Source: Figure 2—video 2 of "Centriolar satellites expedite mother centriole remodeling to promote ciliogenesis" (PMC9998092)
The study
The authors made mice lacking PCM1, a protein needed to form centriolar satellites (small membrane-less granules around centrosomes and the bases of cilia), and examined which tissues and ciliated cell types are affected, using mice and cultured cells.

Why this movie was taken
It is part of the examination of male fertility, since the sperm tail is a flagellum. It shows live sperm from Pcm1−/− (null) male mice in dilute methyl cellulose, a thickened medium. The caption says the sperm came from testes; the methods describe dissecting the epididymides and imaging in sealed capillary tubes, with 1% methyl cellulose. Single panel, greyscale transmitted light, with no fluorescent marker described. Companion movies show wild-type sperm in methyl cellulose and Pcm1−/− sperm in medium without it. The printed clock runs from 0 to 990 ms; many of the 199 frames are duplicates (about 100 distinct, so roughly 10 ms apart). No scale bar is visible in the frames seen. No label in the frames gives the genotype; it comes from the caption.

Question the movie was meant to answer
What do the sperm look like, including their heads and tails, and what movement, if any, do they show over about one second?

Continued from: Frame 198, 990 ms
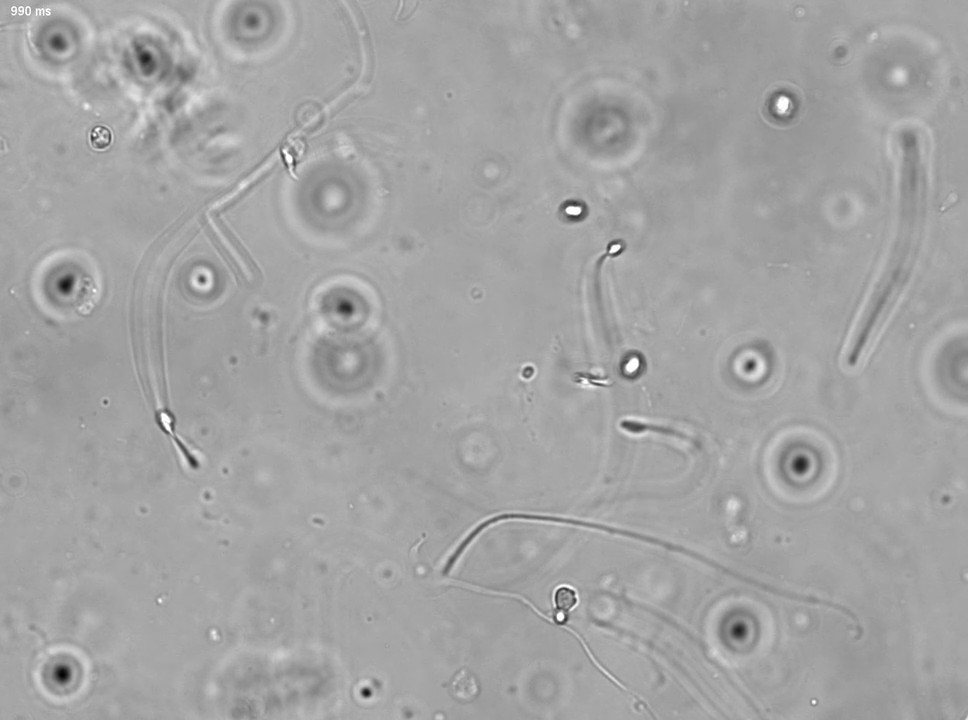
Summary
A mouse sperm swims when dyneins slide axonemal doublets in alternation, sending bends down a flagellum built from a centriole; the same cell must also shape its head and join it to the tail. These Pcm1-null sperm show none of that output in this second. From 0 to 40 ms no followable tail bends. By 210 ms a 5 Hz beat would have completed about one cycle, by 530 ms a 2 Hz beat, and by 990 ms a 1 Hz beat, yet the long tail keeps its arc and curled tip, and the angled and looped tails keep their shapes. Sperm and rounded bodies drift slowly in roughly the same direction, at about one hundredth of the speed of a wild-type sperm in the companion movie. Wild-type sperm in methyl cellulose beat at about 11 Hz and swim across the field, so the medium alone does not stop a normal tail. A null tail in the companion movie without methyl cellulose beats with small amplitude at about 15 Hz, so loss of PCM1 does not abolish dynein-driven bending in every cell. Weak motors that fail under viscous load, lack of ATP, a misbuilt axoneme, cell death and immaturity all remain possible here. Another Pcm1 knockout had normal-looking 9+2 axonemes but 38% motile sperm against 90% in controls (PMC12203921), which favours a functional fault over failure to build the tail.

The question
The movie answers it for this field. The sperm have slender, club-like or compact ends and no obvious hooks, whereas the in-focus wild-type heads show their hooks clearly; viewing angle may still hide some. One long tail has no visible head on its thick end, though its length is close to that of a wild-type tail if the magnifications match. Another tail appears sharply angled, perhaps through overlap, and bent tails are also common in control sperm from the proximal epididymis (PMC9941515). No followable flagellum beats and no sperm swims forward; comparing 0, 210, 700 and 990 ms shows this best, and the closely spaced early frames argue against fast beating. The faint out-of-focus fan beside the angled rod is passive. One field and one second cannot show how common these defects are or prove that PCM1 loss causes them.

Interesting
1. The long tail has no visible head, which could mean a weak head–tail joint, as when connecting-piece proteins are lost (PMC12901780). Confidence is low to moderate, since breakage could do the same. Count headless tails and loose heads in gently prepared wild-type and null samples, and examine necks by electron microscopy.

2. A thin, wavy filament meets or passes the long tail's thick end and carries a bead and a rounded body. It could be a tail lacking accessory sheaths, with retained cytoplasm, or an overlapping fragment. Confidence is low. Stain for axonemal tubulin, outer dense fibres and mitochondria, and use electron microscopy.

3. A small bright sliver near the looped sperm turns gradually, mostly between about 150 and 350 ms, and then largely keeps its new outline, while the nearby tail holds its shape. The turn does not repeat at any beat-like rhythm, so passive tumbling of a loose head or debris is likeliest. Confidence is moderate that it is passive, low as to what it is. Record longer at several focal depths with a DNA dye, comparing live sperm with fixed ones.

